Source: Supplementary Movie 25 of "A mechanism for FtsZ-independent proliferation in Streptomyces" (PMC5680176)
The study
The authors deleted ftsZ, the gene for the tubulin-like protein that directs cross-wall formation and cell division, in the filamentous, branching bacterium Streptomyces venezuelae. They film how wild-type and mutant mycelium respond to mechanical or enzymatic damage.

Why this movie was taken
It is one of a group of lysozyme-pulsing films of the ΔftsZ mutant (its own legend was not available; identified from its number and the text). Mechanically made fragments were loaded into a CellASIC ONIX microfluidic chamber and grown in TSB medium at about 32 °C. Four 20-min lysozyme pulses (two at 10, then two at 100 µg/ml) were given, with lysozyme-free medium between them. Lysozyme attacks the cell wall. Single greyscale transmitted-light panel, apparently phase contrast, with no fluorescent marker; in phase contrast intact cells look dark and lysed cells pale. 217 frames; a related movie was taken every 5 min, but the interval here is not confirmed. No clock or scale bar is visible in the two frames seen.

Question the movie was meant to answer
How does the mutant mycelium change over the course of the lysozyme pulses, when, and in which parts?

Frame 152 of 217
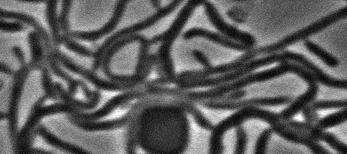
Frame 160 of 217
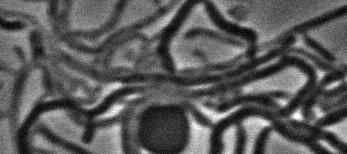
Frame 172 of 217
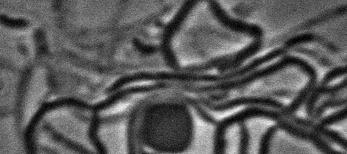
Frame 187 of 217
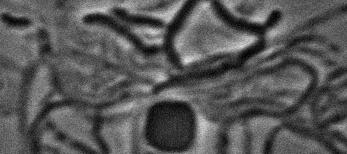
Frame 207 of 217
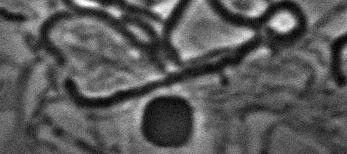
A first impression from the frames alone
A branch stays intact while the parent hypha it grew from empties, although the strain cannot make FtsZ cross-walls. The branch can be followed from its first spike (about frame 83). It stays dark down to its base while the parent fades on both sides of the junction, then founds a new network. Lysis of the first mycelium is therefore not all-or-none: something at or near the branch base stops it. Candidates are a pre-existing FtsZ-independent cross-membrane, a plug or reseal formed during leakage, or wall that resists lysozyme locally. A barrier placed at a branch base would mean that branching itself can create damage compartments.

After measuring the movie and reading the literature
Branch survives as its parent filament bursts
In a Streptomyces mutant that cannot build FtsZ cross-walls, one side branch stays full and regrows a network while the filament it sprouted from empties; the source paper already reports this, citing this movie's group and illustrating it with another example.

What cannot be tested comes first: with one phase-contrast channel, no membrane dye and no GFP, the nature of the barrier is unknown, and a live hypha and a bundle cover the last pixels of the junction.

Streptomyces venezuelae without ftsZ makes no cross-walls, so a lysing mycelium should empty as one cell. In this movie one branch does not. It starts as a spike on the right-hand hypha at frames 83-84 and can be followed as that hypha's branch, which rules out a stray hypha. After drift correction it keeps its darkness (middle 31 to 26, base 33 to 29 grey levels), while the parent right of the junction pales from 28 to 77, half-change at frame 152. Two sister branches pale from 20 to 89 and 25 to 82, at frames 158 and 161, and a loop branch at 153 in a partly contaminated box. The survivor then founds a new network over the ghost of its parent. The observation is confirmed.

The interpretation is only partly supported. Just 1 of 4 measured branches survived, so a branch base allows survival but does not by itself make a compartment. Resealing at the thin neck fits best. A cross-membrane already present, as reported in S. coelicolor, or compression beside the pillar cannot be excluded; both clear survivors sit beside pillars.

Survivors appear in all four other pulsed mutant movies opened, some of them chosen by the authors for survival. The branch-base boundary is clear in Movie 20, likely in Movie 22 and hidden in Movies 24 and 26. I saw none in the continuous-lysozyme Movie 17.

The source paper already says this: surviving fragments were bounded by a tip and a branch site, citing Movies 22-26, which include this one. Figs 3a and 5 and Supplementary Fig. 5b show or model it.

What I did not find there is the delay. In 3 of 3 dying sister branches read cleanly, on two parent hyphae, loss followed the parent by 20-45 min. Against this, the loop branch followed by only one frame and one Movie 20 sister lost nothing. Independent wall failure would look the same.

I withdraw one idea from my first draft, that isolation restarts the stalled tip. In Movie 20 the tip moved by about frame 160, before its parent emptied at frame 167. The finding is real but reported, so I score it low.

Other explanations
1. Pre-existing FtsZ-independent cross-membrane near the base, about 23%. For: such barriers are reported in S. coelicolor, including its ftsZ null (PMC4909990, PMC4990651). Against: the source authors had difficulty detecting them. Not excluded here.
2. Pinching or crowding beside the pillar slows outflow, about 14%. For: both clear survivors (Movies 25 and 20) have their base beside a pillar, and the authors suggest twisting or compression in large mycelial masses. Against: in Movie 20 the branch itself is in open space; untested otherwise.
3. Local lysozyme resistance of young wall, about 6%. Against: the short sister in Movie 25 is younger (appears by frame 118) and died. For: a short stub in Movie 20 kept its grey level.
4. Crossing foreign hypha or optical artefact, about 2%: excluded by tracing from the spike and by neighbours fading in the same frames.

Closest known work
PMC5680176 (source, opened): same event, same movie group, same explanation. What is left as new is only the timing of sister-branch loss. PMC4909990 (opened, passages): FRAP shows GFP-blocking cross-membranes in S. coelicolor and membrane assemblies in its ftsZ mutant; nothing on survival at branch bases in the passages read. PMC4990651 (opened, passages): FtsZ-independent cross-membranes in young S. coelicolor including the ftsZ null, from staining and protoplasts, not live lysis. PMC8748795 (abstract only): S. venezuelae sepX mutant without cross-walls has reduced fitness. PMC7138781 (abstract only): apical part of the non-septate fungus Rhizopus sustains growth after dissection; distant analogy.

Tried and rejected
Foreign hypha crossing above: rejected by tracing. Display, focus or duplicate-frame artefact: rejected. Pillar-based registration: noisy, replaced by template matching. Branch-base kymograph: not decisive. Front detection after frame 164 unreliable except frame 168. Fixed-point measurement in Movie 20: points left the hyphae, discarded and repeated with tracked points. 'Isolation restarts growth': came out against. Literature searches gave no separate report of branch-base survival.

